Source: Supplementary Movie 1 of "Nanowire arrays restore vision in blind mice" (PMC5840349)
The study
The authors place arrays of gold nanoparticle-decorated titania nanowires against retinas of blind rd1/cDTA mice, which have lost their rod and cone photoreceptors, and test whether the arrays can act as artificial photoreceptors.

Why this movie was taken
It is the population imaging experiment, looking at many retinal ganglion cells at once in a dissected blind retina interfaced with a nanowire array, at room temperature. The calcium sensor GCaMP6s (grey, brighter when calcium rises) was delivered by AAV under a synapsin promoter, injected into the eye at P28, and retinas were imaged about 3-4 weeks later; most labelled cells are retinal ganglion cells by Brn3a staining. The stimulus in the matching figure is near UV light, described as whole-field. A printed label ("Light OFF" in the last frame) marks the light state; the first frame has no label. Single panel. Images were captured at 10 Hz, but the movie's playback speed is not stated and some frames are repeated. No scale bar or clock is visible in the two frames seen.

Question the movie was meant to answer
Does GCaMP6s fluorescence in these cells change in relation to the light stimulus, and if so, in which cells and when?

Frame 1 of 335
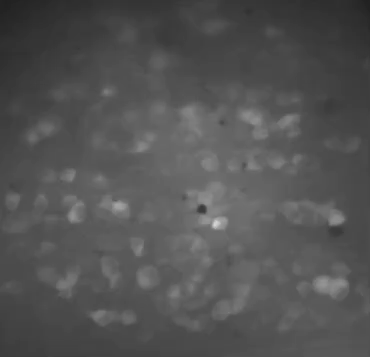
This is the output layer of a blind mouse retina, where ganglion cells still survive although the rods and cones that should drive them are gone. In a healthy retina, photoreceptors change their glutamate release when light strikes, bipolar cells pass that signal inward, and ganglion cells turn it into spikes for the optic nerve. Here the nanowire array sits where the photoreceptors were. The idea is that light separates charge in the gold-titania wires, and the resulting current probably polarises the remaining bipolar cells, which then excite ganglion cells. Spiking opens voltage-gated calcium channels, so GCaMP6s brightens, reporting spikes indirectly and with a lag of hundreds of milliseconds or more.

Dozens of somata, mostly ganglion cells, already fluoresce at very different levels: a few are bright, many are faint, and those toward one edge of the tissue are blurred, probably because they lie out of focus. One frame cannot separate high resting calcium or spontaneous firing, which is common in rd1 retinas, from strong viral expression. The light state is unmarked, so this is only a provisional reference. Light-locked brightening would support a driven response, though the few intrinsically photosensitive melanopsin ganglion cells could also contribute.

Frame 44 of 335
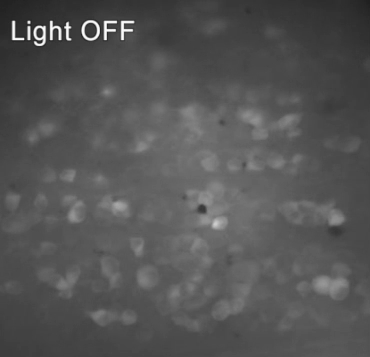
With the stimulus off, nearly all ganglion cells hold a steady calcium baseline: bright cells stay bright and faint ones faint, so their differences probably reflect GCaMP6s expression, focus or sustained calcium. The exception is the very bright cell of the central cluster, which dims slightly while equally bright cells elsewhere hold. Bleaching or changing excitation light should dim them alike, so this cell may be losing calcium as its spontaneous firing slows.

Stability does not mean the other cells are silent. In rd1 retinas, ganglion cells often fire rhythmic bursts at about 10 Hz (PMC4709854), and GCaMP6s decays too slowly to separate such closely spaced spikes, so it could report them as a raised plateau. Repeated frames could also hide brief events. "Off" presumably refers to the near-UV stimulus, since GCaMP6s still needs excitation light, which might itself weakly drive the nanowires or melanopsin cells. The first frame, though unlabelled, matches this dark baseline in most cells.

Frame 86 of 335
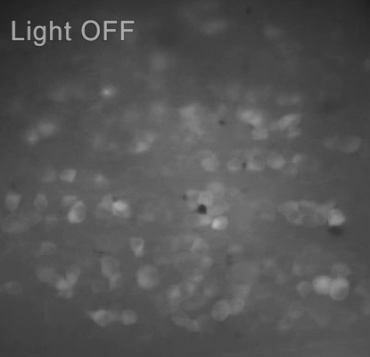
The ganglion cells remain at their unstimulated calcium baseline, with two individual exceptions. The bright cell of the central cluster keeps losing GCaMP6s signal and has now given up about a quarter of its excess over the tissue, while the isolated bright cell near the blurred edge gains slightly. Their opposite, unsynchronised drifts suggest that each is changing its own spontaneous firing, although neither change proves it. No group of neighbours brightens together. The "Light OFF" label is fading, so this is probably the end of the dark period.

Other bright cells show no progressive dimming, so bleaching is not obviously eroding the signal. The population does not climb either, which argues against the imaging light slowly recruiting many melanopsin cells or the nanowires during this stretch, although a response already at steady state before the movie began would look just as flat. Fast rd1 firing could still be hidden in a steady plateau. A rise that follows the stimulus would stand out from this background, cell by cell.

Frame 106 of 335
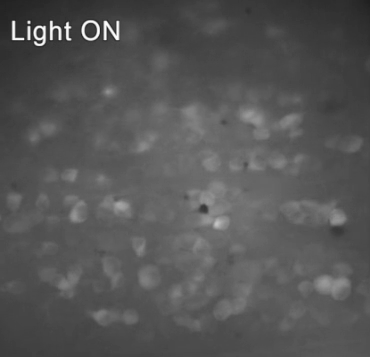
The light period has begun, judging by the label, which starts to fade in at about frame 91, and the ganglion cells stay at baseline until about frame 105. There the first trace of a response appears: the upper responder, a soma in the row above the central cluster, and one soma in the elongated far cluster brighten just above their flicker, while almost every other cell keeps its level. The small sideways shift carries all the cells together, so it is movement of the tissue or the image and not a calcium event.

A delay is plausible. If the nanowires polarise bipolar cells, the signal must still cross a synapse, raise ganglion cell firing and build up calcium before slow GCaMP6s brightens, and room temperature slows these steps. A new image appears about every 2.4 movie frames; if each is one 10 Hz capture, the first trace follows the start of the label by roughly 0.6 s. The label fades in, however, and does not fix the true onset of light, so this is only a rough figure.

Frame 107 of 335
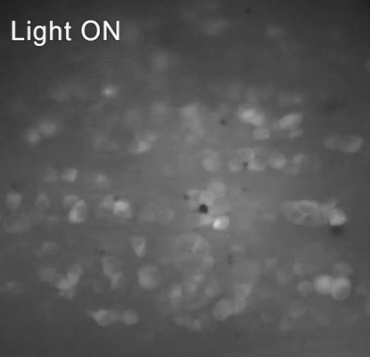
Selected ganglion cells are now raising their calcium: the upper responder and the far-cluster soma step up strongly, the bright cell of the central cluster gains, and a faint round cell beside that cluster begins to stand out as a ring. These local gains exceed the brightening of the tissue around them, while many outer cells stay flat, so they fit spike-driven calcium entry in particular cells.

A diffuse glow also appears through the middle of the field. It is less specific. It could be calcium rising in out-of-focus somata and in dendrites and axons, or fluorescence scattered from the responders. Stimulus light reaching the camera, or near-UV directly exciting GCaMP6s, could add to it, since GCaMP6s can fluoresce that way without a calcium rise. The shape over time should separate these: leaked light would switch fully on with the stimulus, whereas calcium would build up. The glow is strongest where the labelled cells are most densely active and weak at the edges of the field, which a uniform whole-field leak would not by itself predict.

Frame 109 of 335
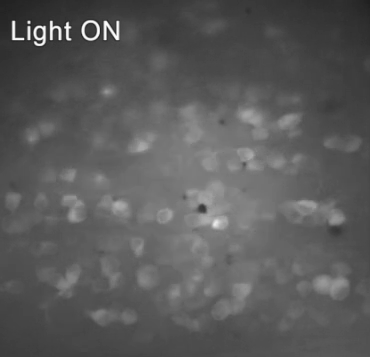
A scattered subset of ganglion cells is raising its calcium together in response to the light, or at least just after the label. The faint round cell beside the central cluster becomes a bright ring, the upper responder and the far-cluster soma climb further, and a soma beside the lower clump and the upper cell of a stacked pair join, so about two dozen somata now stand above baseline while most neighbours stay flat. The ring fits calcium entering the cytoplasm, since GCaMP6s is largely excluded from the nucleus.

Stimulus leakage or a focus shift should affect neighbours alike, so this selectivity favours spiking driven by shared input, probably through bipolar cells. The central glow more than doubles over the same interval instead of staying at one level, so it too looks more like calcium building up in unresolved cells and processes than light switching on. Responders may differ from silent cells in ON or OFF wiring, inhibition or contact with the array. A coincident spontaneous network burst remains possible, and melanopsin-driven responses in dystrophic retina usually start later, after a median of 1.2 s (PMC7147324).

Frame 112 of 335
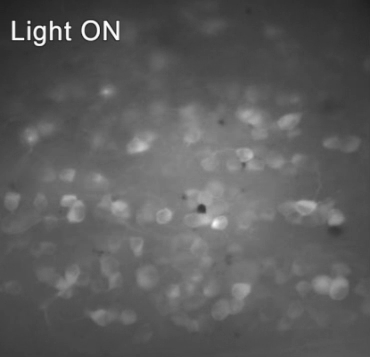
The responding ganglion cells are still gaining calcium and new ones are joining. The ring-shaped cell, the upper responder, the far-cluster soma, the soma beside the lower clump and the upper cell of the stacked pair all brighten clearly, and several near-side somata that had barely moved now rise as well. More than thirty of the roughly 150 resolvable somata now respond, while many neighbours remain flat. Continued entry fits ongoing firing, although slow GCaMP6s binding would also let the signal climb for a while after a brief burst.

Thin processes now light up from several responders: one arching away from the upper responder, one near the far cluster and a branched one on the near side. They are probably dendrites or axons filling with calcium during spiking, and they brighten with their cells, far beyond any sharpening of the image. The glow also keeps growing, as expected if many such processes and out-of-focus cells contribute. Cells rising at different rates would fit unequal synaptic drive, though a spontaneous network burst is still not excluded.

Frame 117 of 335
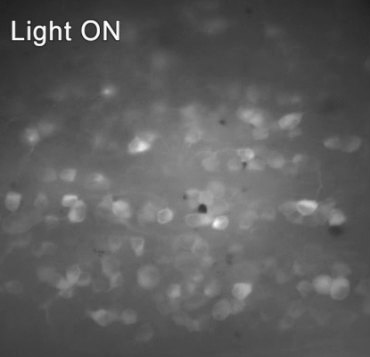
The ganglion cell response is reaching its peak, at slightly different moments in different cells. The far-cluster soma, the soma beside the lower clump, a strong near-side soma and the upper cell of the stacked pair keep gaining calcium, whereas the ring-shaped cell and the upper responder have flattened. A blurred soma next to the ring-shaped cell is among those still climbing. About a quarter of the resolvable somata are now above baseline.

A plateau means that calcium entry has fallen to match extrusion and buffering, so the early-peaking cells have probably slowed their firing, as transient ganglion cells do, or through inhibition or spike adaptation. The arching process of the upper responder and the branched near-side process are already fading a little while somata hold. Thin processes have more membrane per volume, so they should report a drop in calcium entry sooner. The glow has stopped growing too. Because cells differ while they share the same light, stimulus leakage or bleaching cannot be the main cause.

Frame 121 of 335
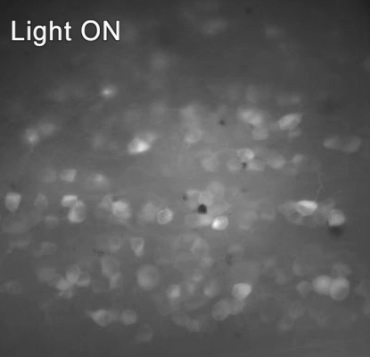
The population has turned from calcium gain to recovery. The upper responder and the ring-shaped cell begin to decline and some near-side somata fall faster, while the far-cluster soma is only now at its peak and a few blurred cells are still gaining on their surroundings. So peaks are spread over several successive images, which fits cells that stop firing at different times or carry different calcium loads.

The diffuse glow across the middle of the layer falls as well, by about a fifth from its maximum over this interval, in a run of small steps as each new image arrives. It built up over several images and is now declining gradually, with a time course like that of the cells, so it is mostly calcium signal from out-of-focus somata and processes, or light scattered from them. A stimulus leak should instead drop all at once. The glow therefore does not mark when the light ended, and the label still reads on. Recovery has thus begun either during illumination, through adaptation or inhibition, or after an offset that the movie does not show.

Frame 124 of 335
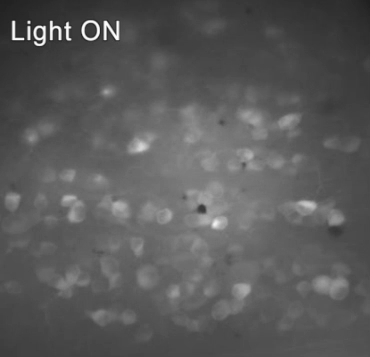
The responding ganglion cells are recovering together. The ring-shaped cell and the upper responder lose several percent of their rise, and the far-cluster soma has just passed its peak and starts to dim too. The glow shrinks by another similar step, in parallel with the cells, as expected if it comes from unresolved calcium-loaded cells and processes.

A parallel fall fits pumps and exchangers removing calcium as firing slows, with GCaMP6s releasing its calcium slowly. The processes continue to fade, the arching one beside the upper responder fastest. Thin neurites can clear calcium faster than somata because they have more membrane per volume, which would explain this.

The persistent somatic signal does not prove continued spiking: a slow sensor would stay bright after firing stopped. The label still reads on, so adaptation during illumination and an unmarked offset both remain possible.

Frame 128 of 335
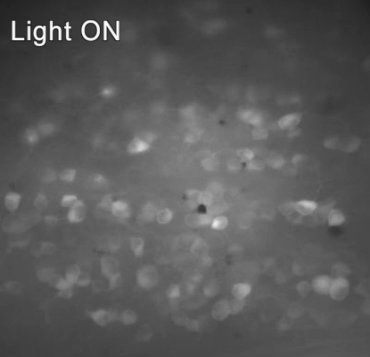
Calcium keeps falling across the responders. The ring-shaped cell and the far-cluster soma lose similar fractions of their rise, so there is no sign that the far cell is sustaining its firing while the ring cell stops. No new cell joins, and the glow continues down at the same pace.

A smooth fall with no abrupt end is what pumps and exchangers would produce once calcium entry drops, slowed further by cool tissue and by GCaMP6s releasing its calcium late. The processes are ahead of the somata: the one beside the far cluster has lost about a third of its signal since frame 121, against about an eighth for the soma. That supports the idea that neurites clear calcium faster, although a process this thin also fades more easily into its background. The label still reads on, so offset and adaptation are not yet distinguished.

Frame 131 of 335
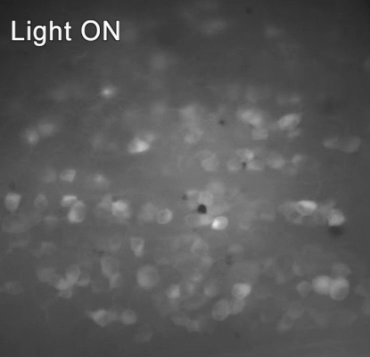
Responders across the field are bringing their calcium down, and the far-cluster soma now does so as clearly as the ring-shaped cell: each loses about a sixth of its remaining rise over this interval. Flat non-responders, including the bright pair on the far side, hold, so bleaching or a fall in excitation light is a poor explanation for the loss.

The shared pace suggests a common limit, either calcium extrusion or release of calcium by the sensor, more than separate firing programmes. Some near-side somata have fallen much faster and are already well below half of their peak, so not every cell sits at that limit. They may have taken in less calcium or stopped firing earlier. The process beside the far cluster has lost over half of its signal since frame 121, well ahead of its soma, which again fits quicker clearance from a thin neurite.

No cell begins a new rise, so there is no sign yet of a second burst or an OFF response, although the label still reads on.

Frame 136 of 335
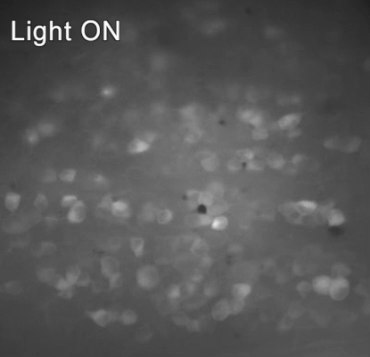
The responding ganglion cells continue a shared recovery and are about halfway down from their peaks. The ring-shaped cell still keeps roughly half of its rise and the far-cluster soma somewhat more, a difference that mainly reflects the far cell's slightly later peak. The bright cell of the central cluster stays above its level just before the light, and flat neighbours hold.

The two responders are therefore falling at nearly the same pace, so a near-saturated sensor or longer firing in the far cell is not needed to explain it. The clearer contrast is with the early-fading near-side somata, which have almost lost their signal. Those differences could arise from transient and sustained firing, or from calcium load and buffering; GCaMP6s brightness alone cannot separate these.

The glow shrinks with the cells, as unresolved calcium-loaded cells and processes would. No new responder appears, which fits one brief episode of drive followed by slow clearance.

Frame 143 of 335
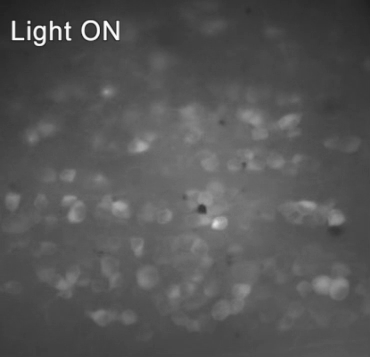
The responding ganglion cells are still in the main part of their calcium recovery. The ring-shaped cell and the far-cluster soma each lose about a quarter of the rise they had left, while the bright cell of the central cluster and flat neighbours change little. The ring remains traceable, at somewhat over a third of its peak.

A near-constant fractional loss per interval is what extrusion working in proportion to the excess calcium would give, filtered by slow release from GCaMP6s. If new images arrive at the 10 Hz capture rate, the rise halves in roughly a second, within the range reported for AAV-delivered GCaMP6s in cortex, about 0.5 s in one setting and 1.8 s in another (PMC4177405). So the decay need not mean any continued firing, though low residual firing would look much the same.

No responder starts a new rise, so there is no visible OFF response or second network burst. If spontaneous bursts this large were frequent, another might have appeared by now, which modestly favours the light as the trigger, but a single episode cannot settle it.

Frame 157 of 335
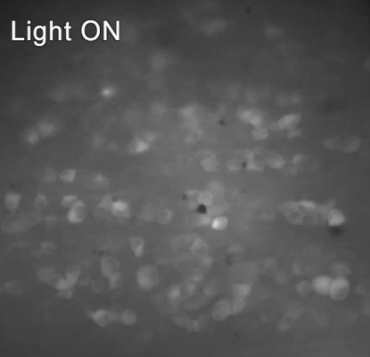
The responding ganglion cells are still returning toward resting calcium. The ring-shaped cell and the far-cluster soma each lose close to two-fifths of what remained, the ring declining to a faint outline and the far soma approaching its neighbours. The bright cell of the central cluster, which had also risen, fades a little too, while flat somata hold, so clearance is confined to cells that had taken up calcium.

The recovery suggests that these cells' pumps and exchangers still work: membrane damage from near-UV or the wires would more probably leave calcium high. Their similar pace is again what ordinary extrusion, seen through a slow sensor, would give.

The isolated bright cell near the blurred edge does not follow the others: after dimming, it brightens slightly again while the responders fall. It is probably changing its own firing, independently of the shared response. No group rises with it, so there is no sign of renewed stimulation or a second network burst, although the label still reads on.

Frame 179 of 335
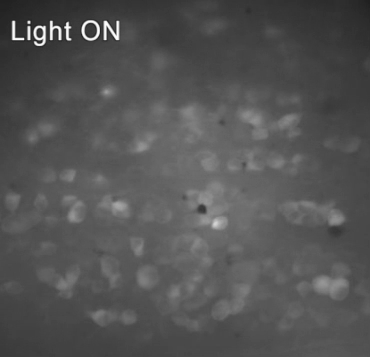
The responding ganglion cells have nearly finished clearing their calcium. The ring-shaped cell fades into its surroundings, with about a tenth of its peak rise left, and the far-cluster soma keeps a little more but is hard to tell from its neighbours. The diffuse glow is back at its level before the light. Flat cells such as the bright pair on the far side hold throughout, so the loss remains specific to responders and is not bleaching or tissue drift.

The slowing approach to baseline fits calcium entry having stopped and extrusion finishing the job. Return to rest shows that the rise was reversible, so these cells could in principle respond again; only another stimulus would test that.

No responder rises anew, so there is still no visible OFF response or network burst. If the label is literal, these cells have stopped responding despite continued light, through adaptation or inhibition. A stimulus shorter than the label would also explain it, and nothing in the image marks its end.

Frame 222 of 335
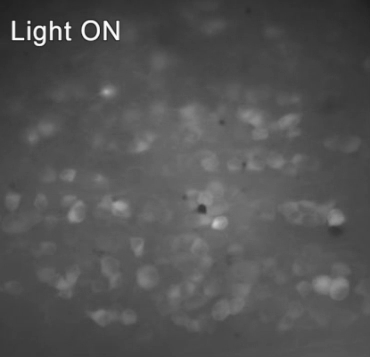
The light-associated episode is essentially over: the ring-shaped cell, the far-cluster soma and the other responders lose their last trace of raised calcium, and entry and extrusion appear balanced across most of the population. One cell now does the opposite. From about frame 215 the isolated bright cell near the blurred edge starts a clear, sustained rise, alone, while its neighbours stay level. Its timing, long after the shared response, fits spontaneous firing or a slow light response of its own; the movie does not separate these.

For the responders, this quiet stretch shows no second rise or delayed OFF response. In another dystrophic retina, melanopsin-driven firing began after about a second and persisted for tens of seconds after light (PMC7147324), so the early, short response seen here does not look melanopsin-driven. Responders do not visibly dip below their earlier baseline, so there is no sign that their resting activity was suppressed afterward. The "Light ON" label persists without a shared response, so either these cells adapted or the stimulus was shorter than the label.

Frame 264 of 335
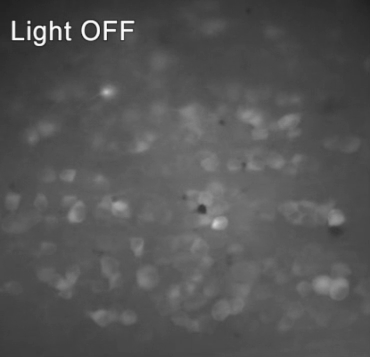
Most ganglion cells stay at resting calcium as the label switches from "Light ON" to "Light OFF" at about frame 246, but the isolated bright cell near the blurred edge is clearly active. It completes one calcium rise before the switch, partly recovers, and begins a second after it, far beyond flicker and without its neighbours. Since the first wave came under the "ON" label, the second is not simply an OFF response; repeated spontaneous bursts in this one cell fit better.

A soma in the upper far-side group also brightens slightly at about frame 255, by roughly a quarter of its response to the light, and a neighbour may join it. Both had responded earlier. This could be a weak OFF or rebound response in one or two cells, or chance, and a single offset cannot tell.

The ring-shaped cell, the far-cluster soma and the other main responders show no change, so the population has no broad OFF response at the labelled offset. If the stimulus ended before the label changed, they saw no step in light here and the test says little.

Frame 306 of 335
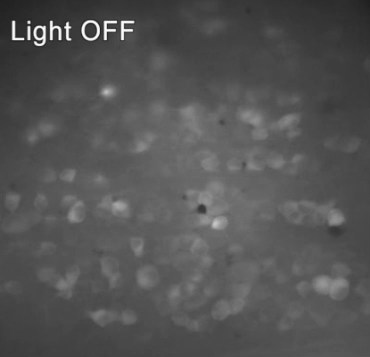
Most ganglion cells remain at resting calcium in this dark stretch, with entry and extrusion in balance, while the isolated bright cell near the blurred edge reaches the peak of its second calcium wave at about frame 274 and then slowly recovers. At its brightest, a short process stands out beside the soma, as expected if calcium also fills a neurite. The change is several times larger than its gain during the shared light response, so this cell reports calcium well, and it is doing so on its own schedule.

The soma in the upper far-side group that had brightened slightly settles back. The ring-shaped cell, the far-cluster soma and the flat bright pair keep their levels. The one coordinated rise in this movie therefore remains the one soon after the light label, with no second population event. That favours light-driven input over a frequently recurring network burst, though rarer bursts are not excluded. The quiet also says nothing about how the drive reached the cells: separating the nanowires from other direct effects of near-UV would need a blind retina without the array, or synaptic blockers.

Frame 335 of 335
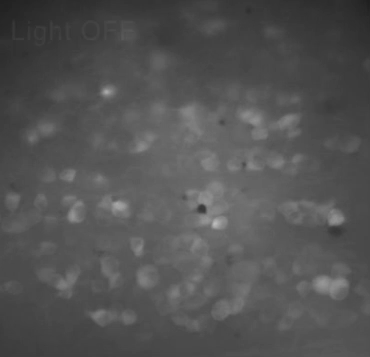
The movie ends with nearly all ganglion cells at resting calcium. The isolated bright cell near the blurred edge is still coming down from its second wave and remains brighter than at the start, and the bright cell of the central cluster dims slowly again, as it had in the dark before the light. These two cells have calcium that drifts or bursts without the rest. No late population rebound has appeared. Because some frames are repeated, this quiet may cover less real time than it seems, so it argues only modestly against rare network bursts.

Over the whole movie, about a quarter of the resolvable somata raised calcium soon after the light label and then recovered, most at a similar pace and some faster, while the majority stayed flat. This fits brief, light-triggered firing shaped by each cell's own synaptic input and calcium clearance. The flat cells are not necessarily unresponsive: a small change in firing, or a decrease from an already low rate, could escape GCaMP6s. A single episode still leaves repeatability untested.

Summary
In this blind retina, ganglion cells outlive the rods and cones. The nanowires are meant to replace those cells by turning light into a signal that probably reaches ganglion cells through bipolar cells. Spiking admits calcium, which GCaMP6s reports slowly. A new image arrives about every 2.4 movie frames; if each is one 10 Hz capture, 24 frames are about a second.

Most ganglion cells held a steady calcium baseline in the dark, although one bright central cell slowly dimmed. The light label began to fade in at about frame 91. A first trace of response appeared at 105 in two cells, about two dozen somata had risen by 109, and roughly a quarter of the resolvable somata were raised by 114, while most stayed flat. Peaks fell between about 112 and 123. A central glow rose and decayed gradually with the cells, so it is mostly calcium in out-of-focus cells and processes, or scattered light from them. Responders had lost half of their rise by about 130 to 145 and were near rest by 179, as extrusion outpaced entry. No second population rise followed. One isolated cell instead showed two large calcium waves of its own, from 215 and from about 255, peaking at 274.

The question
The movie answers partly. GCaMP6s fluorescence rises soon after the light label in a scattered minority of cells: the ring-shaped cell beside the central cluster, a soma in the row above, one in the far cluster, one beside the lower clump, the upper cell of the stacked pair and some thirty others. The rise begins about 14 frames after the label starts to appear, roughly 0.6 s if images are 10 Hz captures.

The label fades in and stays on until about 246, long after recovery, and nothing in the image marks the true offset, so transient responses under continued light and a short stimulus look alike. At the label's offset only one or two cells brightened, slightly. In another dystrophic retina, melanopsin-driven firing started after about 1.2 s and lasted tens of seconds after the light (PMC7147324), unlike the shared response here. One episode cannot show repeatability, and without an array-free retina or synaptic blockers this movie cannot show that the nanowires caused it. The companion pupil movie compares blind eyes with and without wires under UV, but tests a reflex, not these cells. Responder identity as ganglion cells is likely, not proven.

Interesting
Responders separate by speed. The ring-shaped and far-cluster cells recover at nearly the same pace, while some near-side somata fall to a third of their peak in about half that time, and neurites fade before somata. This could reflect transient and sustained ganglion cell types, or different calcium loads. I am fairly sure of the timing, unsure of the cause. Paired electrical recording, then type-specific staining, would test it.

A few bright, evenly filled somata, such as the overlapping pair on the far side, barely change. After AAV delivery, GCaMP6 can accumulate in the nucleus, a sign of poor cell health (PMC4177405), so some flat cells may be unable to report spikes. Confidence is low, since focus also blurs nuclei, and the brightest central cell, which looks filled, does respond. Nuclear staining and electrical stimulation would test it.

The isolated cell near the blurred edge gains only slightly with the others but later brightens several times more, in two waves on either side of the label's offset. I am confident that the change is real, because its neighbours stay level and a process lights up beside it. Spontaneous bursting is the likeliest cause; a slow, melanopsin-like light response is not excluded. Long dark recordings, with and without synaptic blockers, would test it.

